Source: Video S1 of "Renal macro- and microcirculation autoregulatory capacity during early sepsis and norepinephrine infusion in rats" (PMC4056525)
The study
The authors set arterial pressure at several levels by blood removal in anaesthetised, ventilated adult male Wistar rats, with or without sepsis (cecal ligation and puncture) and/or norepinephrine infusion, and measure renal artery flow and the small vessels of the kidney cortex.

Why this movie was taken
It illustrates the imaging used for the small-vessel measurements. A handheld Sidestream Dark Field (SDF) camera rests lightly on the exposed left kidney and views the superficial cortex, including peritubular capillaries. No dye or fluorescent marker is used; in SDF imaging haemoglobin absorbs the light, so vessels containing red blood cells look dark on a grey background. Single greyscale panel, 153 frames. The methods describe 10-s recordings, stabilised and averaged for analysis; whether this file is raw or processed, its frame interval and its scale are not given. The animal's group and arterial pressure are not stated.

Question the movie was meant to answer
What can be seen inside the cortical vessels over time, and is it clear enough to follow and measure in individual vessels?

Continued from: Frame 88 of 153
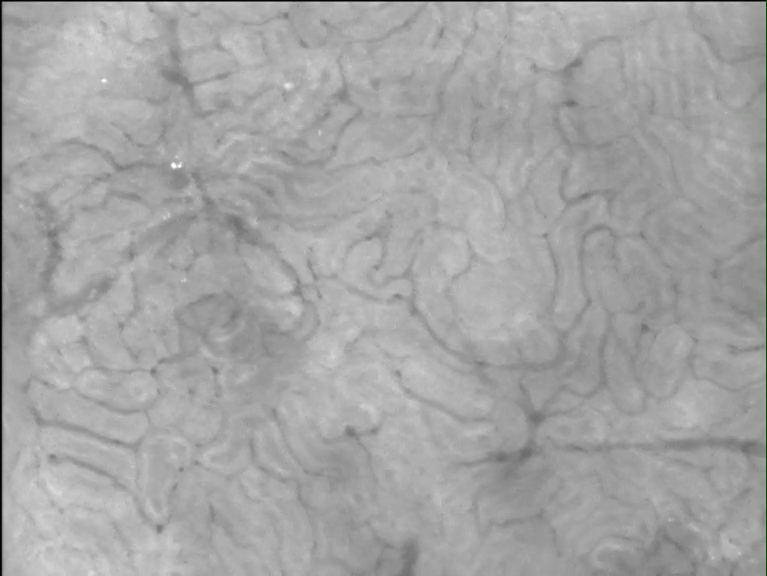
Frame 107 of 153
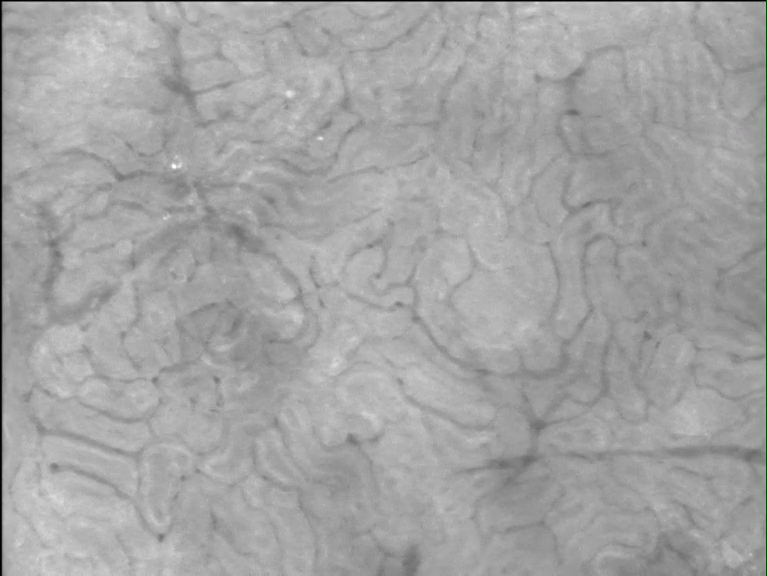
Blood flows out of the upper-left junction in two directions at once and around the large rounded tubule, while the cortex completes another push and return. Gaps leave that junction along branches on both sides between frames 88 and 96, two of them along the same branch. From about frame 96 to 105, successive gaps pass along the arc beneath the large rounded tubule, up the adjoining capillary and over the loop beside it, always in the same direction, at two to four capillary widths per frame. The hook-shaped capillary carries another.

Tubules and vessels travel about one and a half more capillary widths by frame 91, reverse from frame 94, come back nearly three widths by frame 100 and then creep. Neither phase reverses the flow.

The analogue SDF camera records 25 or 30 frames per second [PMC8084773], so a roughly 25-frame cycle would be about 60-70 breaths per minute, close to a rate used for ventilated rats in another study [PMC10034006]. The clip would then last five to six seconds rather than ten. The broad bands, trunk and parallel capillaries keep their calibre and red-cell filling.

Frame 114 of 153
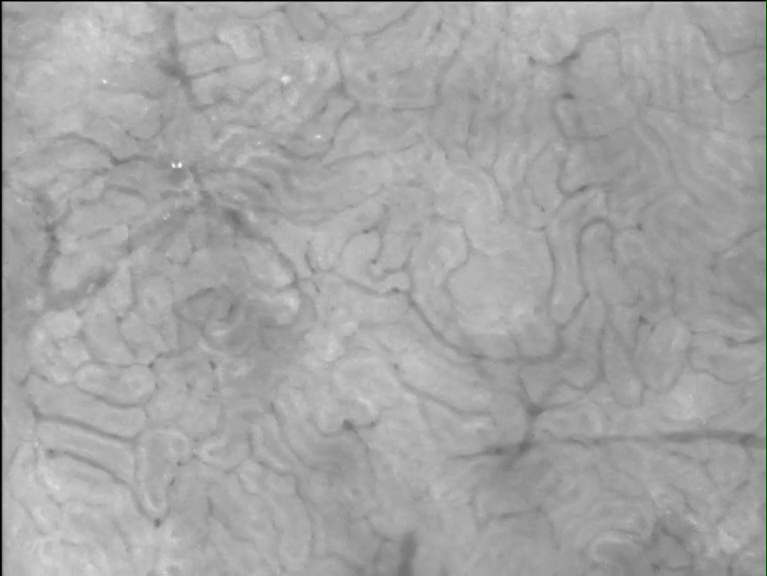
The kidney cortex rests through the end of one ventilator-like cycle and is pushed again at the start of the next, with no visible adjustment in its circulation. Tubules and vessels hold nearly still until frame 111. By frame 114 both star-like junctions, the superficial trunk and the parallel capillaries have slid together by about two capillary widths, with little deformation. Pushes have now begun near frames 11, 36, 61-62, 86-87 and 112. Such even spacing strongly favours mechanical ventilation over hand drift; a rat heart, normally beating several times per second, would fit only if the frame rate were unusually high.

Blood motion is seen early in this interval: the gap that had reached the top of the capillary loop beside the large rounded tubule slides over it until about frame 109. After that few gaps can be followed, and the columns look continuous. Since gaps are rare events, their absence for a few frames is not stalled flow.

The arc beneath the large rounded tubule, the broad bands and the trunk keep their calibre and haemoglobin contrast, so there is no sign that the push squeezes red cells out.

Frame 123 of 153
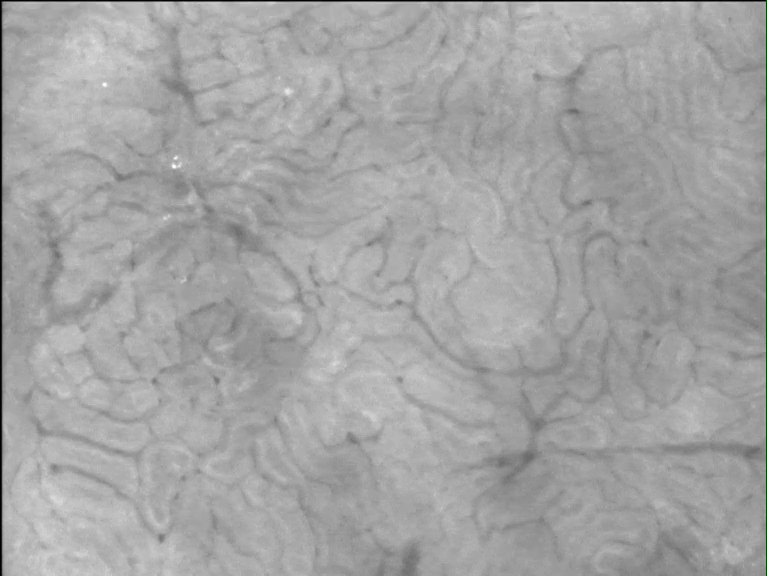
The kidney cortex reaches the end of its push and is then returned, while blood again leaves the lower star-like junction. Tubules and vessels move a little more than half a capillary width by frame 116, hold until about frame 118, then reverse and travel about two and a half widths by frame 123, the timing that ventilation predicts. The parallel capillaries end displaced somewhat farther than the lower star-like junction, so the soft parenchyma deforms slightly as it recoils.

Near frames 120-123 a gap travels outward in the lower junction's side branch, the path taken at frames 59-67, and another rounds the hook-shaped capillary in the upper-right cortex in its usual direction. Repeated outward passages make it firmer that the junction is an efferent feeding point and show that recoil of the tissue does not reverse flow there.

The arc beneath the large rounded tubule keeps its calibre and darkness through push and return, so it is not visibly emptied or refilled. The broad superficial trunk also keeps its calibre, but no gap can be followed in it.

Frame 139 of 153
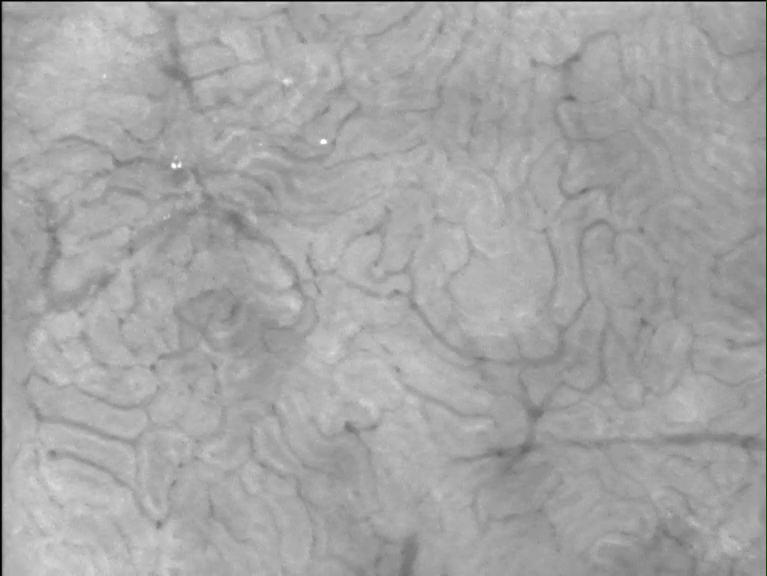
A pale gap makes one of the movie's clearest passages while the cortex rests and is pushed again. From frame 132 to 139 it climbs a capillary that curves around a tubule just beside the large rounded one, about one and a half capillary widths per frame, and follows the vessel over the tubule's top. The tissue is still for its first half and sliding for its second, yet the gap keeps its course, so the push does not visibly stop this flow. Earlier, near frames 123-130, gaps again move outward from the lower star-like junction's side branch.

Tubules and vessels finish their return by frame 125, then only creep until frame 136. By frame 139 they have slid together by about two capillary widths. This sixth push began about 25 frames after the fifth, further supporting ventilation, and the upper-left and lower-left cortex lead the lower junction slightly, so the soft parenchyma deforms.

The capillaries and trunk keep their calibre. Moving surface reflections cross the broad bands near the upper-left junction, so paling there is not evidence that blood has been squeezed out.

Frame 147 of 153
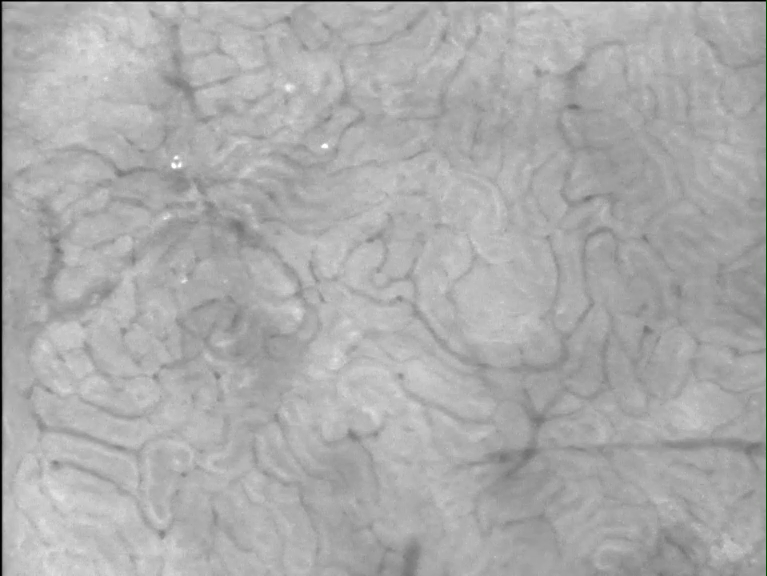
The kidney cortex finishes its sixth push and starts to return, with blood flowing in capillaries at several places. Tubules and vessels travel less than a capillary width farther by about frame 141 and pause, then reverse from about frame 144 and come back nearly two capillary widths by frame 147. The return begins as predicted, so lung inflation and recoil remain the best explanation, although no airway signal confirms it.

Between frames 140 and 144 a gap runs the length of the upper parallel capillary to the hairpin-shaped tubule, about four capillary widths per frame, as at frames 33-36. From about frame 144 another leaves the lower star-like junction and climbs its side branch, the same route as at frames 59-67. From frame 145 a gap moves up the left part of the arc beneath the large rounded tubule, while earlier gaps in the right part ran the other way, so blood must enter the arc somewhere between.

Calibre does not visibly change. The whole field brightens and gains contrast steadily, which accounts for crisper tubule and capillary borders.

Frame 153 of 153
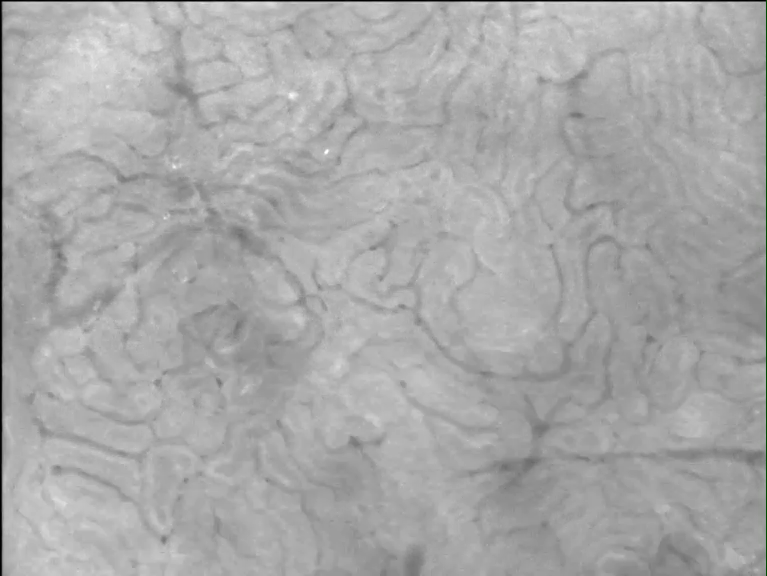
The kidney cortex settles after its sixth push while the last visible blood gaps complete their runs. The gap that left the lower star-like junction near frame 144 reaches the far end of its branch by about frame 150. The one in the left part of the arc passes into the next capillary and runs leftward to about frame 151. The lower junction and trunk move a further one to one and a half capillary widths by frame 150, then creep; the upper-left and lower-left cortex move slightly less, so the tail of the recoil is a little uneven.

At frame 153 fine capillaries and tubule borders fade together as the field darkens in one step. This is a display change like those at frames 34 and 52, not emptying.

Overall, the movie shows perfused peritubular capillaries in which passing gaps give direction and speed in individual vessels, and two star-like junctions that feed them. No gap was followed in the broad trunk, and with no pressure change documented, autoregulation remains untested.

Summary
In the kidney generally, peritubular capillaries receive blood from efferent arterioles, take back the fluid that tubules reabsorb and drain into cortical veins. Here haemoglobin outlines a network that keeps the same branching and calibre from frame 1 to frame 153, and blood moves through it. Faint pale gaps in the red-cell columns, plasma gaps or leukocytes, run along individual capillaries at about one and a half to four capillary widths per frame, always in the same direction in a given vessel. They leave both star-like junctions, so these are probably efferent arterioles reaching the surface. No vasoconstriction, dilation or emptying is visible, but no pressure change is documented, so autoregulation is untested.

The tissue is also moved mechanically. Pushes begin near frames 11, 36, 61-62, 86-87, 112 and 137, and returns near frames 18, 44, 69, 94, 119 and 144. This 25-frame rhythm, with rests between, probably reflects ventilation. Regions sometimes travel unequally, so the soft parenchyma deforms slightly. The whole field brightens over frames 23-33, 38-51 and 139-152 and darkens in one step at 34, 52 and 153; these changes, and frame-to-frame alternation in crispness, are gain or compression, not red-cell loss.

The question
Yes for direction, and for approximate speed in several individual capillaries. A gap crosses the upper parallel capillary at frames 33-36 and again at 140-144; the lower one carries a slower gap at 37-43. Gaps leave the lower star-like junction at 59-67 and 144-150, and the upper-left junction on one side at 5-11 and the other at 53-57. One capillary can be followed clearly at 132-139. Gross calibre is stable: the parallel capillaries and the arc vary by only a few percent between rest and push.

There are limits. Gaps are faint and occasional, and are readable only when tissue motion, with its local deformation, is discounted. No gap was followed in the broad trunk, and a continuous column without a gap could be flowing or stalled. Neither frame rate nor scale is given. If the whole usual SDF field of 0.94 mm and 25 frames per second apply [PMC8084773], speeds would be roughly 0.3-0.9 mm/s. The clip would last about six seconds, too short for tubuloglomerular feedback oscillations near 0.03 Hz [PMC10034006].

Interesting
1. Both star-like junctions send blood outward. Star vessels in rat kidney stem from efferent arterioles [PMC10034006], which fits. I am fairly confident. The lower junction's long trunk is unresolved: it could supply the star, or be a separate venule passing beside it. Labelled red cells or faster imaging in the trunk would decide.

2. Dark dots are probably places where vessels turn between surface and depth. A gap emerges from the dot at the blunt end of the lower parallel capillary (frame 37), and others vanish at dots (frames 65 and 80). Trapped red cells are unlikely at these. Depth imaging with a plasma dye would test the rest.

3. Neighbouring capillaries differ in speed: gaps in the upper parallel capillary move nearly twice as fast as the one seen in the lower. This may be ordinary heterogeneity, since the animal's group is unknown; more passages per vessel, in control and septic animals, would test it. Flow direction survives repeated tissue displacement, although gaps are too few to exclude changes in speed with each breath; ventilator pauses would help.

